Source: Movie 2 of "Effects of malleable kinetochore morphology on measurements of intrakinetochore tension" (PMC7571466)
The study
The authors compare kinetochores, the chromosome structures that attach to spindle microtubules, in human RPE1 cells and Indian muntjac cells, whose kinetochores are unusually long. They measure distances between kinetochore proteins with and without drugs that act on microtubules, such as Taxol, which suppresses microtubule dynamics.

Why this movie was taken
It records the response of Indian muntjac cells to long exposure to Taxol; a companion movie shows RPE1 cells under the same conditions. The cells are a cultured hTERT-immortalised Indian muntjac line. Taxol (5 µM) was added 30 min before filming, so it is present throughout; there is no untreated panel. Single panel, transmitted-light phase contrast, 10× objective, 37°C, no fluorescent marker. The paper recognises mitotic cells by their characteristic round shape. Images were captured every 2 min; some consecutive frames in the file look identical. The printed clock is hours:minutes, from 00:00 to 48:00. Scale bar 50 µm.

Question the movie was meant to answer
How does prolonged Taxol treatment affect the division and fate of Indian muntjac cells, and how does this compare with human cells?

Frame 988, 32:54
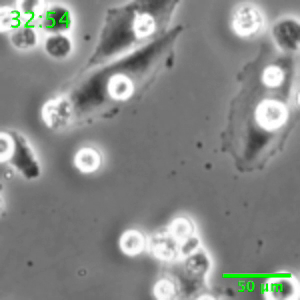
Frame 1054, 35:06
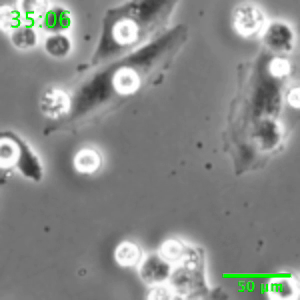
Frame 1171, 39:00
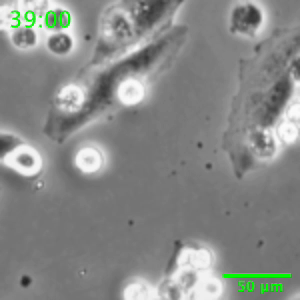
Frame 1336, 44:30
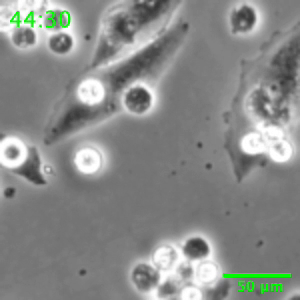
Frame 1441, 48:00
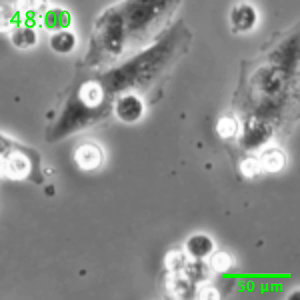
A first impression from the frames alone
Corpses on living flat cells flatten and fade, while corpses on bare substrate persist: possible engulfment by surviving fibroblasts. Dark corpses on bare substrate stay compact, round and haloed for many hours (upper-left cluster to 48:00; upper-right one from 38:42). Two corpses lying over flat cells behave differently. The right-hand one (lysed 34:36) becomes a low granular disc without a sharp halo, and the flat cell fills with granules and rounded inclusions by 44:30-48:00. The one over the uppermost cell (dark from 37:42) shrinks to an irregular mass by 44:30-48:00. In other systems fibroblasts can clear dead neighbours as non-professional phagocytes, so Taxol survivors may be doing this here. Flattening on a soft, moving cell, or simple superposition, is the main alternative. The notes treat these bodies as passive cargo only.

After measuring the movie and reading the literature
Corpses over surviving cells lose their outline
In one Taxol film of deer cells, two of two dead cells lying over surviving flat cells had weaker outlines and one broke up, while three on bare dish stayed round; whether the survivors swallowed them could not be tested.

The decisive test is missing: one-plane 10x phase images cannot show whether a corpse is inside a cell. What can be checked is whether corpses on surviving flat cells behave differently from those on bare dish.

They partly do. On bare dish, 3 of 3 corpses stay one round body for 9 to 19 hours, although they shrink and lighten. Over the body of a flat cell, 2 of 2 have a weaker rim, and 1 of 2 breaks up: the upper one dims from one side over half an hour near 36 h, keeps an outline for about eight hours, then separates into lobes at about 45 h. The right-hand one lyses within six minutes and ends as a faint ring with a dark core.

Several measurements go against the first reader. Three of three corpses touching the margin of a flat cell keep strong contrast for 3 to 7 hours, so contact alone is not enough. Contrast in the two affected corpses is low from lysis and does not fall steadily, and the right-hand one is sharp and dark for a while. One bare-dish corpse, next to the clock, overlaps their contrast range. Granules rise just as much in the long central cell, whose dark corpse is intact.

The RPE1 film gives some support: one lysed body at a cell margin loses its halo in about 12 minutes as the margin comes to lie outside it, and is gone within three hours; another dwindles over about four. I selected both because they vanished, and followed no bare-dish corpse there.

Covering and engulfment (45%) is only just ahead of a corpse lying outside, dimmed by the cell beneath it and kneaded by its movement (42%). The margin corpses fit the second view well; the break-up of the upper corpse and the RPE1 disappearances fit the first. Entosis fits poorly, since both bodies stay bright and haloed until lysis.

The paper reports only arrest and death. Figure S1C, drawn from this movie, was not among the files. The nearest paper I opened shows RPE1 cells taking up small apoptotic bodies; Taxol-induced entosis is also known, and fibroblast clearance of the dead is long established. What would be new is whole-corpse clearance with Taxol present, in muntjac cells, and that is untested. Membrane-labelled survivors with z-stacks, counting corpses over, beside and away from cells, would settle it.

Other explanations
1. Corpse outside the cell, halo weakened by lying over it, and kneaded by its movement: about 42%. For: R's contrast is low immediately at lysis and toggles frame to frame; margin corpses, with less cell beneath them, keep contrast 3 of 3. Against: the long-cell corpse overlaps that cell's margin at frame 1231 and stays sharp, though margin overlap is a weak test of lying over the thick body; RPE1 bodies disappear, which detachment or slipping under a cell could also give.
2. Ordinary decay everywhere: about 7%. For: bare-dish corpses shrink and lighten, upper-left-1 overlaps R and U in contrast. Against: 0 of 3 break up.
3. Entosis before death: about 5%. For: Taxol promotes it in 16HBE and MCF7. Against: R and U stay bright and haloed until lysis.
4. Drift, focus or repeated frames: about 1%. Bare-dish texture is flat, control corpses in the same frames stay sharp, and no consecutive kept frames are identical.

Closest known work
Nearest opened: PMC10356898 (passages): RPE1 cells form phagocytic cups and take up apoptotic bodies. Same: RPE1 line, dead-cell uptake. Differs: 2-5 um cups, staurosporine-made bodies, no Taxol, no muntjac. Left as new, if real: whole corpses, Taxol present for two days, muntjac.
PMC5505699 (passages): Taxol promotes entosis of arrested mitotic cells into adherent neighbours. Differs: cells enter before lysis; epithelial lines.
PMC9632905 (passages): doxorubicin-senescent tumour cells overtop and engulf neighbours, possibly also dead ones. Differs: tumour cells, drug.
PMC10669708 (passages): vacuoles of senescent engulfing cancer cells; cites a 2019 J Cell Biol report I did not open.
PMC5712531 (abstract only): fibroblast and epithelial efferocytosis known for half a century.
No muntjac clearance paper in one search.

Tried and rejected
Automatic template tracking slid off R, U, upper-left-2 and the edge corpse; hand anchors with local refinement replaced it. Steady fading: rejected, no sustained decline. Any contact with a flat cell weakens a corpse: rejected, 3 of 3 margin corpses keep contrast. Granules as evidence of uptake: rejected, they rise in the long cell too. One-sided sweep as a mark of engulfment: rejected, U does it and R does not. Fixed-threshold dark area for comparing places: rejected, bare-dish corpses also lighten. Body B as a third case: not counted, its source left the frame.

